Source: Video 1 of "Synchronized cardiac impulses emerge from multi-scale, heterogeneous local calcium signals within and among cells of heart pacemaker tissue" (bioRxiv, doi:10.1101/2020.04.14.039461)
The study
The authors dissect the sinoatrial node (the heart's pacemaker) with surrounding atrial tissue from one-to-three-month-old C57BL mice, pin it flat with the inner (endocardial) side exposed, keep it at about 36 °C, and image calcium within and among its cells at several magnifications. They also label fixed nodes for marker proteins.

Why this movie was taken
It is the low-magnification overview of one spontaneously active preparation. The tissue is loaded with the dye Fluo-4 AM (shown in grey, brighter when calcium rises); cell-wide calcium rises are used as a readout of action potentials. Single panel: superior vena cava opening on the left, inferior vena cava opening on the right, about 2.5 mm apart; crista terminalis at the bottom; the inter-atrial septum lies near the top but is not visualised. The paper gives camera rates of 500-700 Hz and 2 ms steps for the related figure; this file's frame interval is not stated, and about half its frames are repeats. Some preparations received cytochalasin B to reduce movement; whether this one did is not stated.

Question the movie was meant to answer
Where and when does calcium change across the node, and how does this compare between places and over time?

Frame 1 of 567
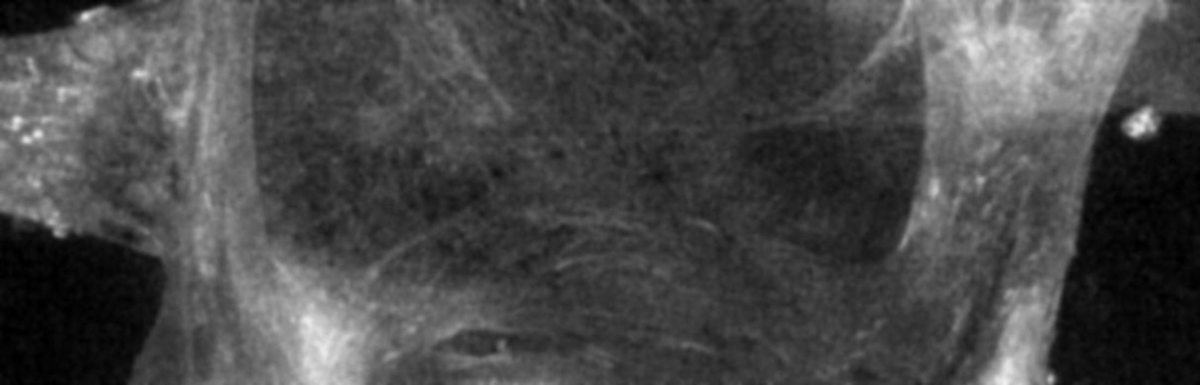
The sinoatrial node lies in the thin wall between the two caval veins, bordered by the crista terminalis, a thick atrial muscle bundle, and here it is opened out with its inner face exposed. From other work, its pacemaker cells depolarise on their own between beats: HCN channels and sodium-calcium exchange, the latter fed by small calcium releases from the sarcoplasmic reticulum, carry the membrane to threshold. L-type and other calcium channels then fire, the reticulum empties more fully, and Fluo-4 reports a cell-wide calcium rise. Gap junctions pass excitation to neighbouring cells and on into atrial muscle. The movie asks where that rise appears first, how it spreads, and whether every region takes part equally on each beat.

At this moment the tissue is probably between beats. The intercaval wall is uniformly dim, with fine strands arching alongside the crista and no bright front crossing it. The stronger signal along the caval borders and at the crista's superior end follows the anatomy, so it more likely reflects thicker tissue or heavier dye loading than active calcium release. Streaks near the inferior vena cava suggest aligned cells or fibres. One frame cannot separate resting brightness from a calcium transient, so this serves as a provisional baseline.

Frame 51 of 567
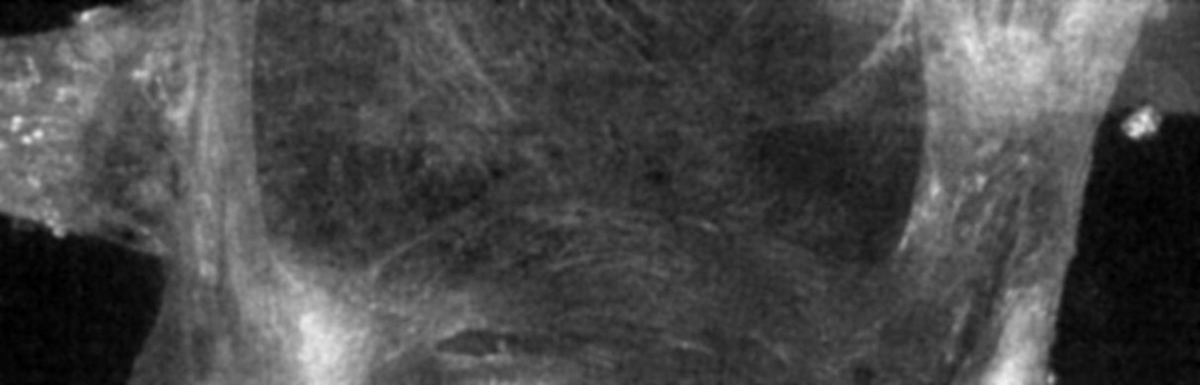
The node fires one beat and recovers, confirming that the first frame showed rest. Calcium rises first in a small cluster of elongated cells, about 0.3 mm long, in the dark intercaval area between the superior crista and the diagonal septal bundle. This nodal cluster brightens gradually and leads the crista by about four frames, so it is probably the leading pacemaker site. A faint strip at the superior end of the crista-side strands follows. The crista's superior end and the upper diagonal septal bundle then rise almost together, the strands two frames later and the inferior caval wall about three, consistent with gap-junction spread. In the bundles the fast rise and slower fall fit action potentials triggering sarcoplasmic reticulum release, followed by SERCA reuptake and sodium-calcium exchange. Calcium is nearly back to baseline now.

The beat also reveals which tissue is excitable: elongated, aligned cells appear where the wall looked featureless, and sparse fine fibres respond across the dark area beside the superior vena cava. The superior caval flap barely changes, perhaps because it holds few myocytes, lies out of focus or loads poorly. The inferior caval wall combines a bright resting level with a true transient.

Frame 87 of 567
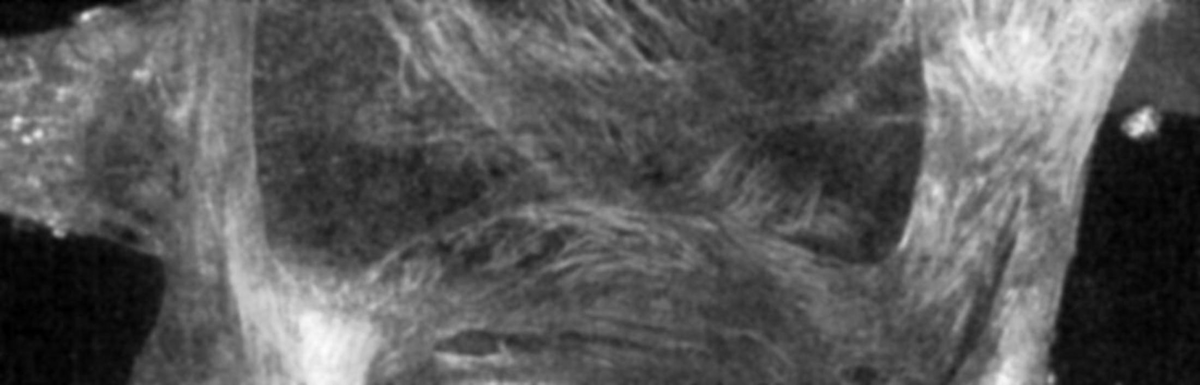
The node completes its rest and fires a second beat from the same place. Calcium drifts slightly lower in the bundles through the pause, while the nodal cluster between the superior crista and the diagonal septal bundle is already brightening about five frames before the crista. The faint strip at the superior end of the crista-side strands follows. The crista's superior end and the upper diagonal septal bundle then rise almost simultaneously, with the inferior caval wall still at rest; within three more frames that wall, the crista-side strands and a comb of fine cells near the inferior vena cava have all risen.

The diagonal bundle is active at its superior end slightly before the end nearest the crista. Excitation therefore probably reaches the septum by a superior route of its own, rather than across the contact with the strands, although that route is not visible. The crista and septal bundles look like atrial muscle driven by the dimmer cluster.

Recovery is uneven too: the septal bundles fade clearly while the inferior caval wall stays bright. Later activation contributes, but its septal-side part also has a somewhat longer transient. The same regions respond as before and the superior caval flap again barely changes.

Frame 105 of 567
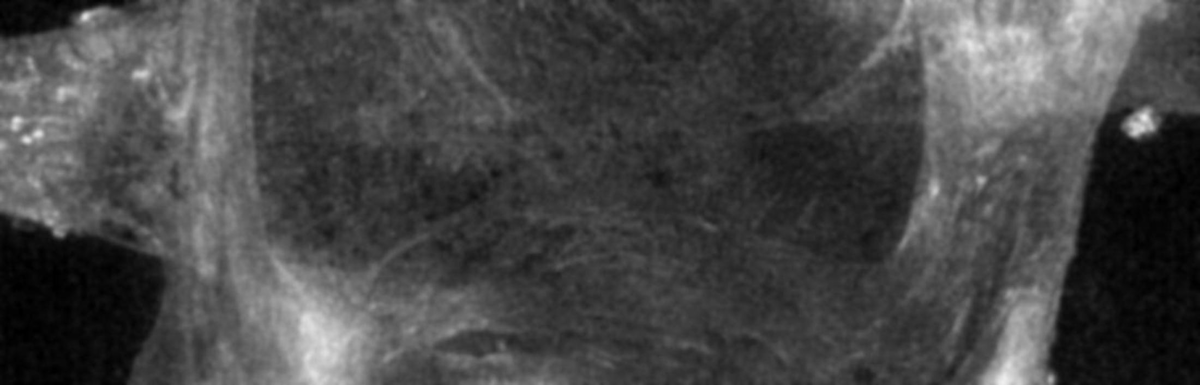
The tissue is clearing calcium from the second beat, with no new activation. Most of the fall comes early, followed by a slow tail, as expected when SERCA and sodium-calcium exchange work against a shrinking calcium load. Relative to each region's own peak, the septal bundles, crista-side strands and comb decline nearly in parallel. The strands that remain legible as thin arcs are therefore mostly resting fluorescence, not calcium held for longer.

The septal-side part of the inferior caval wall is the clear laggard, keeping more of its transient partway through the fall. It rose only about a frame after the strands, so late activation cannot explain all of this; slower removal there is possible. What remains bright in that part ends at a sharp border continuous with the tissue edge beyond the vein, so a second tissue layer probably adds resting fluorescence. Its small persistent spots stay in place, more like dye-rich cells or debris than local calcium releases. The next rise of the nodal cluster has not begun.

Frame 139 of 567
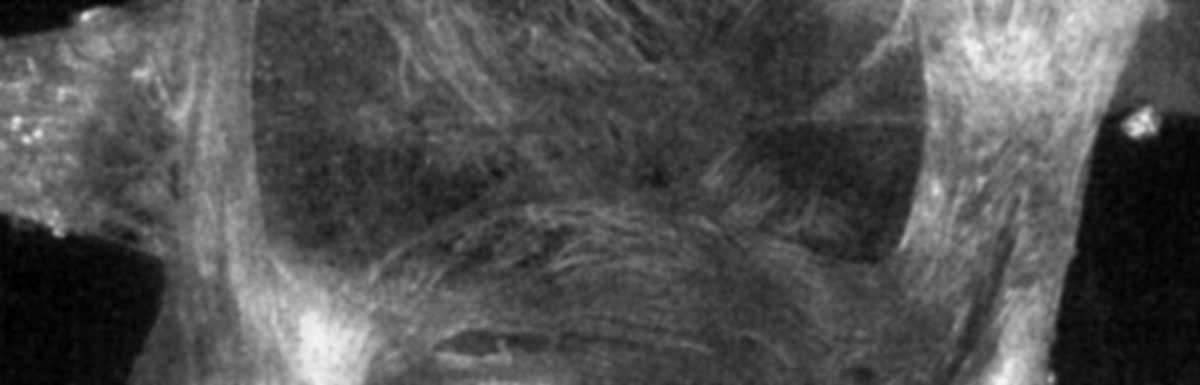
The node fires a third beat, about 46 frames after the second rather than the 51 that separated the first two. The nodal cluster again brightens first, about four frames before the crista's superior end, and the upper diagonal septal bundle follows the crista within half a frame. The crista-side strands rise about two frames after the crista, and the inferior caval wall and comb about three, consistent with gap-junction spread toward the inferior vena cava. The early territory is the same as on the previous beat, with the diagonal bundle again active slightly earlier at its superior end. Whether the shorter interval is a real change in pacing or missing frames is uncertain.

The comb of fine cells near the inferior vena cava becomes distinct after the strands. Fixed landmarks do not shift during the beat, so contraction does not explain its faint start; those cells activate late.

In the inferior wall, aligned active cells cross the sharp resting border, which supports an extra layer of background fluorescence rather than a limit of excitable tissue. Calcium is now falling everywhere, with the diagonal bundle slightly ahead.

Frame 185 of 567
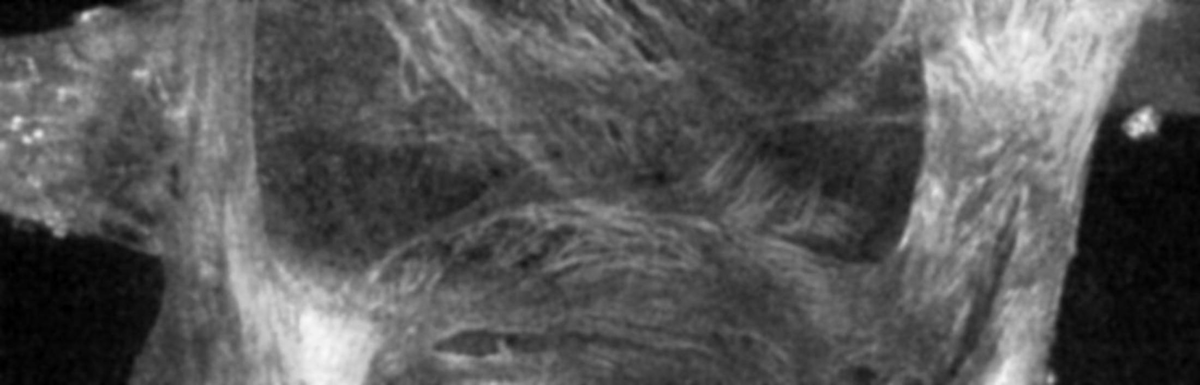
The node recovers from the third beat, rests, and fires a fourth. Bundle calcium falls until the comb sinks into the background, but rest is not silent everywhere: the nodal cluster brightens about six frames before the crista, followed by the strip at the superior end of the crista-side strands. The crista's superior end rises next. The diagonal septal bundle now trails it by about a frame, whereas the two were nearly simultaneous on the first beats. The strands rise about two frames after the crista, and the inferior caval wall and comb about three, as before.

The change is therefore confined to the septal side, as if the route that reaches it were slowing while the crista route stays constant. One beat is too little to call it a trend.

The comb is legible while still weak, which fits late activation. As calcium falls, the septal-side inferior wall keeps most of its signal and the diagonal bundle is a little ahead. The fine fibres across the dark area beside the superior vena cava respond again, perhaps as thin atrial or pacemaker strands.

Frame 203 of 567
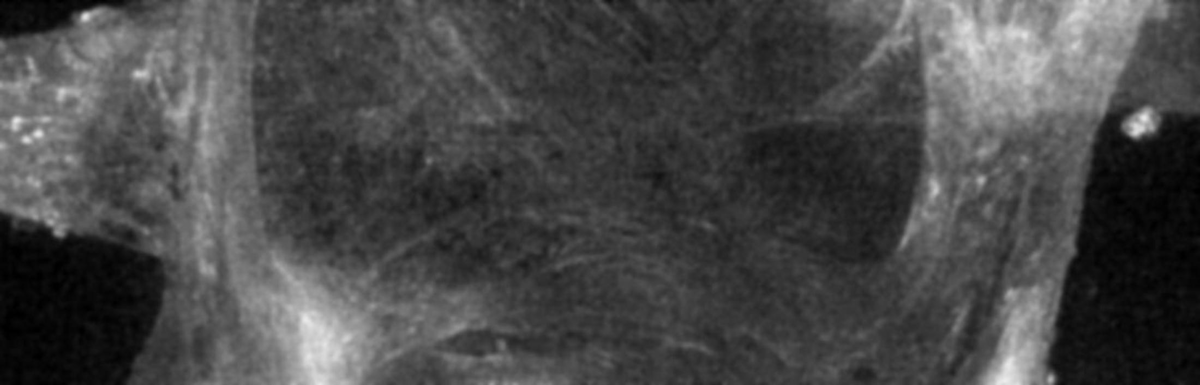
The node clears calcium from the fourth beat without firing again. The fall is quick at first, then slows. Measured against their own peaks, the septal bundles, comb and crista-side strands decline nearly together, so the thin arcs left along the strands now are mainly resting fluorescence. The diagonal strand toward the superior vena cava also stays faintly visible and probably has a brighter resting level. The comb looks as if it fades sooner than the strands chiefly because its resting signal is weaker.

In the inferior caval wall, the septal-side part declines last. The aligned active cells fade and the straight border returns, as expected if their transient had masked a steady extra layer of fluorescence. SERCA and sodium-calcium exchange are probably restoring diastolic calcium, refilling the reticulum for the next beat. The exchanger's inward current should aid pacemaker depolarisation, but the nodal cluster has not yet begun its next rise.

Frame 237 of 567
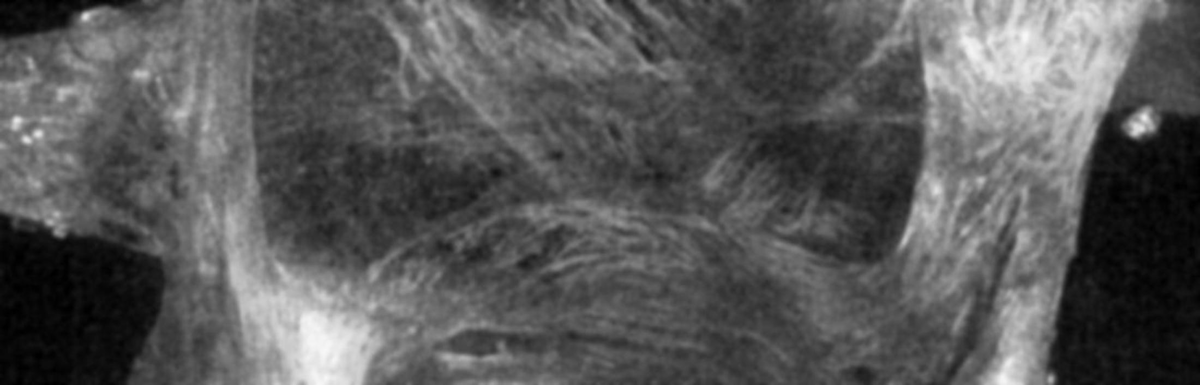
The node recovers, rests and fires a fifth beat, led again by the nodal cluster in the dark intercaval area, about six frames ahead of the crista's superior end. The diagonal septal bundle follows the crista by about one and a half frames, slightly later than on the previous beat, so a delay is building on the septal side. Within the septum the spread still starts superiorly: the diagonal bundle leads, the bundles beside it follow by about a frame, and those toward the inferior vena cava are later still. The strands, the inferior caval wall and the comb keep their usual delays of about two to three and a half frames after the crista.

The fine fibres crossing the dark area beside the superior vena cava have also slipped later along with the septum, suggesting that they share its route of excitation. The steady crista delays argue that the conduction change is local, perhaps weaker drive or slower conduction on the septal route. Calcium is now falling. Relative to its own peak the septal-side inferior wall retains most, while septal bundles and strands are close together.

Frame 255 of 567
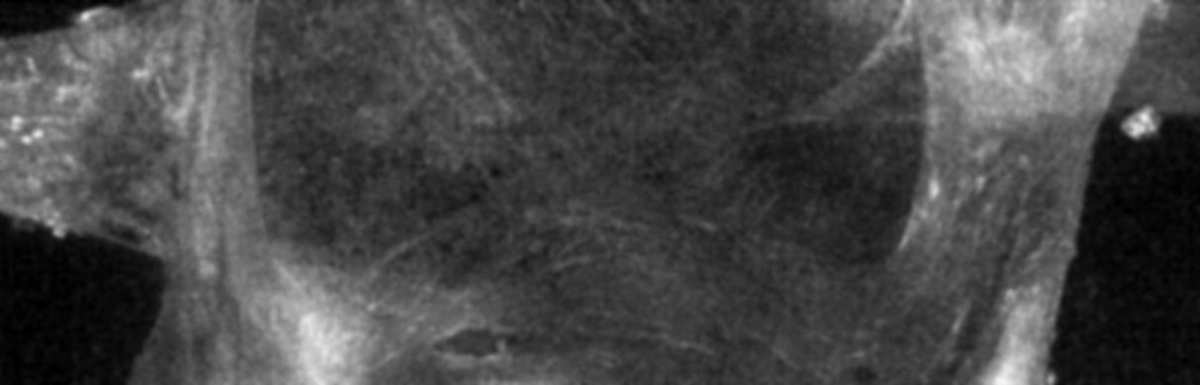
The tissue clears calcium from the fifth beat and does not fire again. Most of the fall comes early, then slows as SERCA and sodium-calcium exchange probably work on a shrinking load. The fine fibres beside the superior vena cava recover early because their transients are short. The septal bundles, comb and crista-side strands decline at nearly the same relative pace, and by now only a few per cent of each transient remains. The thin arcs along the strands are thus mostly resting fluorescence.

The inferior caval wall loses its aligned active cells and its straight border returns, so resting fluorescence accounts for part of the brightness there during the beat; its septal-side part is again the slowest to decline. A branching strand joining that wall on its septal side stays visible as its surroundings darken, as does the diagonal strand toward the superior vena cava. Both probably have high resting fluorescence rather than prolonged calcium release. No sign of the next beat is resolved yet.

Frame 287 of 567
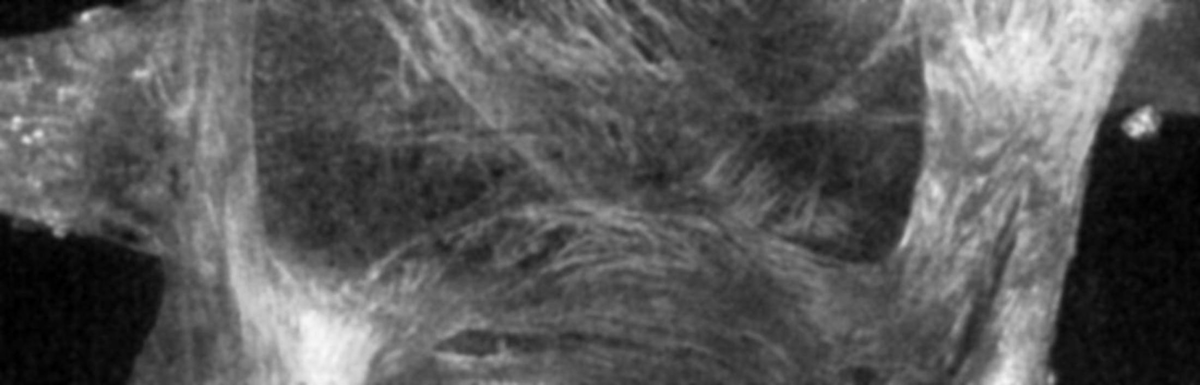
The node finishes its rest and fires a sixth beat. The nodal cluster brightens about six frames before the crista's superior end, while the bundles are still at diastolic level. The crista then rises, the diagonal septal bundle about a frame and a half later, and the crista-side strands about two frames after the crista. The septal bundles toward the inferior vena cava and the comb respond later.

The beat also shows how excitation enters the inferior caval wall. The part nearest the crista rises first, then the inner cells, then the septal-side part about a frame behind the first, while the tissue between the septal bundles and that wall is later still. Gap-junction spread therefore probably reaches this wall along the crista rather than from the septum.

The fine fibres beside the superior vena cava rise after the crista, so they look like followers. The branching strand joining the inferior wall brightens at its fork, so it includes some excitable cells as well as resting fluorescence.

Calcium is now falling everywhere, most slowly in the septal-side inferior wall.

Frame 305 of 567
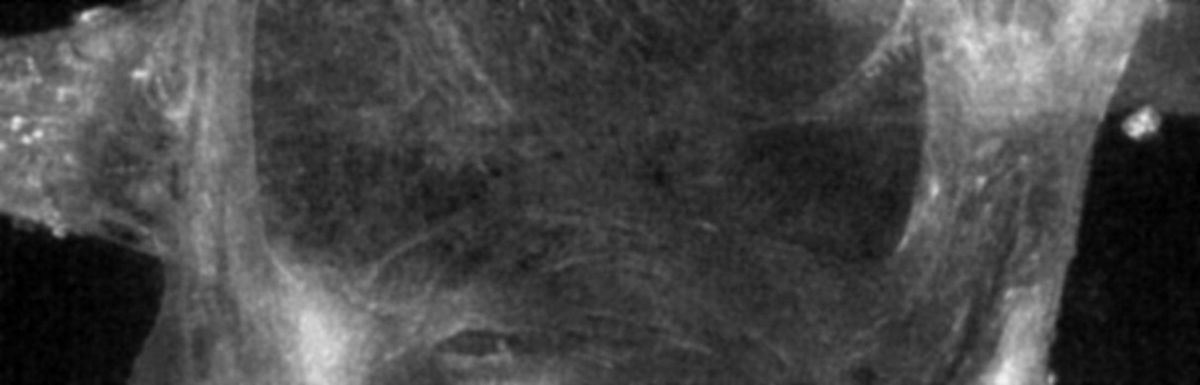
The node clears calcium from the sixth beat without firing again, and the recovery sequence closely repeats the last one. The septal bundles, comb and crista-side strands fall almost in parallel relative to their peaks, the fine fibres beside the superior vena cava recover a little earlier, and the septal-side inferior wall is last. The strands end as thin arcs because their resting fluorescence is patterned, not because they hold calcium longer. Such repetition points to stable regional calcium handling rather than chance variation between beats.

The inferior caval wall dims across its width, and its straight border re-emerges as the aligned active cells fade, again separating their transient from steady background. The branching strand that joins this wall now divides in the same way: its fork loses the signal gained during the beat, while the arm nearest the wall, with short side spurs, stays visible, so resting fluorescence probably dominates there.

Falling calcium should let the reticulum refill. Landmarks in the tissue do not move through the cycle, so contraction is probably suppressed here. No local pacemaker release is resolved.

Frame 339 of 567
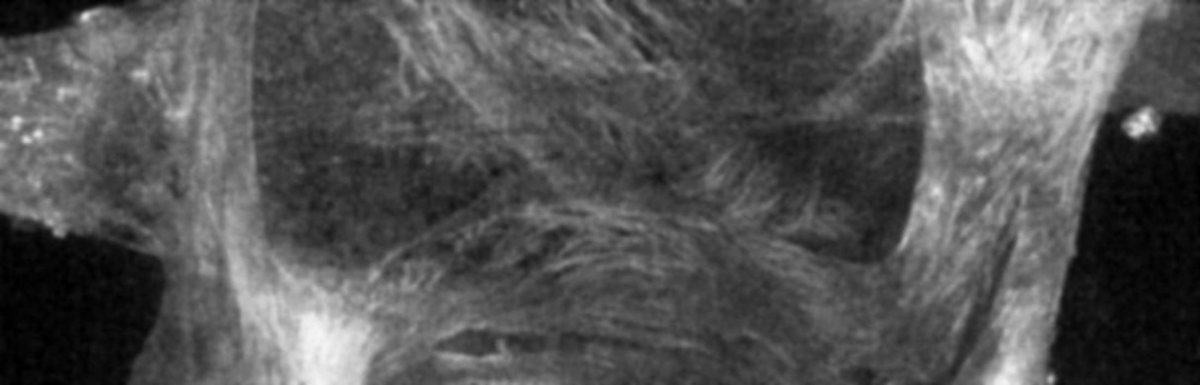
The node rests and fires a seventh beat, about 49 frames after the sixth. The nodal cluster again brightens first, about five frames before the crista's superior end. The diagonal septal bundle now follows the crista by about two frames, roughly together with the crista-side strands, where on the first beat it rose with the crista itself. The inferior wall and comb keep delays of about three and three and a half frames, so the crista pathway is steady while the septal side falls progressively behind. The fine fibres beside the superior vena cava are late too.

Within the inferior wall, the part nearest the crista rises first, then the inner cells, and the outer free margin slightly later, so excitation probably crosses the wall toward that edge through gap junctions. The tissue between septum and wall is still later, which again disfavours a septal entry.

Calcium is now falling, and the septal bundles no longer lead: relative to their peaks they keep slightly more than the strands, as expected from their later start. The leading site is unchanged, but atrial activation is not identical from beat to beat.

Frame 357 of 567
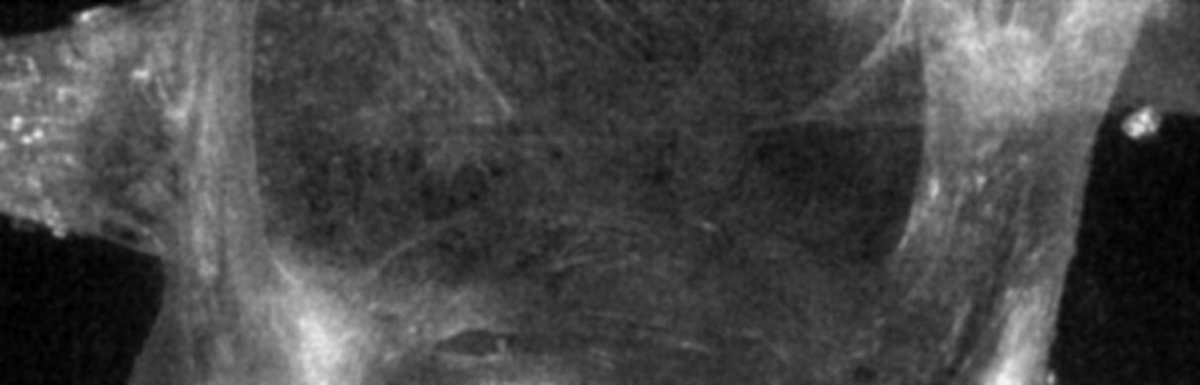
The node clears calcium from the seventh beat and does not fire again, repeating the earlier recovery. Nearly all of the transient has gone from every region now, and what still marks the crista-side strands is mostly their resting pattern. The diagonal strand toward the superior vena cava and the branching strand at the inferior wall remain, again consistent with high resting fluorescence.

The outer free margin of the inferior caval wall adds a useful comparison. Its cells rose slightly after the inner cells, yet their transient lasts about as long and their streaks fade with them. Late activation therefore does not bring prolonged calcium here. Near the crista, part of that margin stays bright with an abrupt edge, so some of its signal is probably steady background. The next rise of the nodal cluster has not begun.

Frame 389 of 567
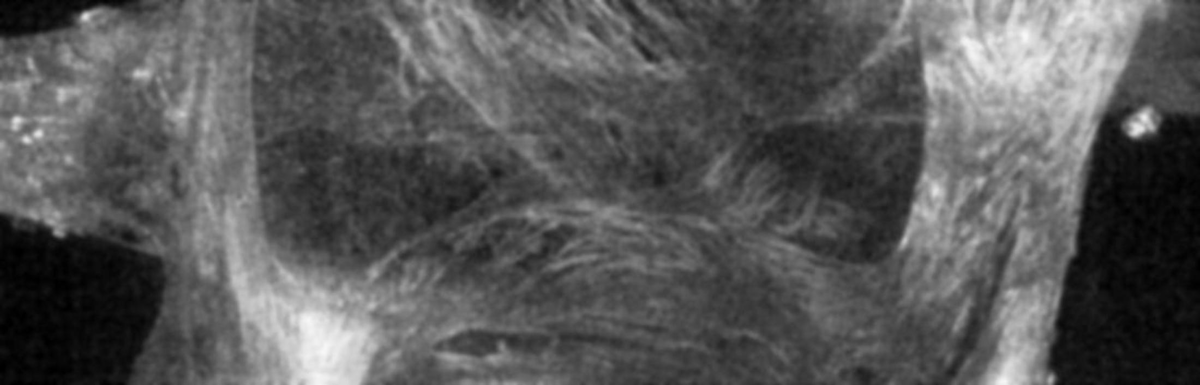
The node rests and fires an eighth beat, with the nodal cluster again the first to brighten, five to six frames ahead of the crista's superior end. The crista-side strands follow the crista by about two frames, while the diagonal septal bundle now lags the crista by nearly three and is only faintly up when the strands are already active. It also rises almost simultaneously along its length, where on the earliest beats its superior end led. Excitation arriving by the superior route and excitation crossing from the crista side may now be meeting in the bundle.

The inferior caval wall and comb keep their delays. The wall is entered first beside the crista, and the inner aligned cells slightly precede the outer margin, supporting outward gap-junction spread. The margin does not respond evenly: long cells on its septal side brighten strongly, but a mottled patch nearer the crista rises much less and a narrow cleft stays dark. These may contain fewer myocytes, more connective tissue or out-of-focus cells, so local conduction block is not established.

Calcium is now falling, with the septal bundles retaining more of their peak than the strands.

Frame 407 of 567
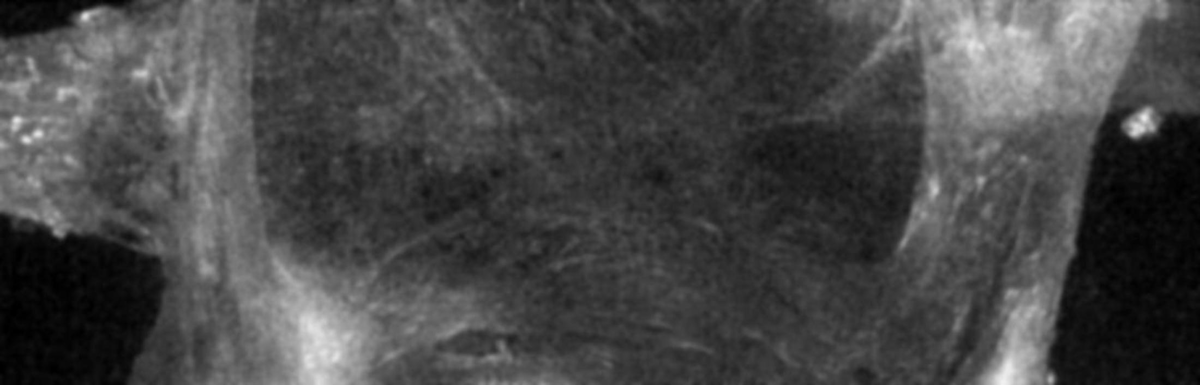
The node clears calcium from the eighth beat without firing again, most of it early before a slow tail, as SERCA and sodium-calcium exchange probably restore the diastolic level. The septal bundles reach half recovery about a frame after the crista-side strands, having started later, and still show striations as the comb blurs into the background. The strands end as thin arcs that mainly reflect resting fluorescence.

In the inferior caval wall, the long cells of the outer margin lose their streaks, and the mottled patch nearer the crista, which had risen little, changes least. That fits a small transient there rather than trapped calcium. The straight border returns and now continues across the dark intercaval area beside the wall, strengthening the case for an overlapping tissue layer. The crista's superior end loses its fibre detail but keeps a smooth glow, probably resting or out-of-focus fluorescence. No local pacemaker release is resolved.

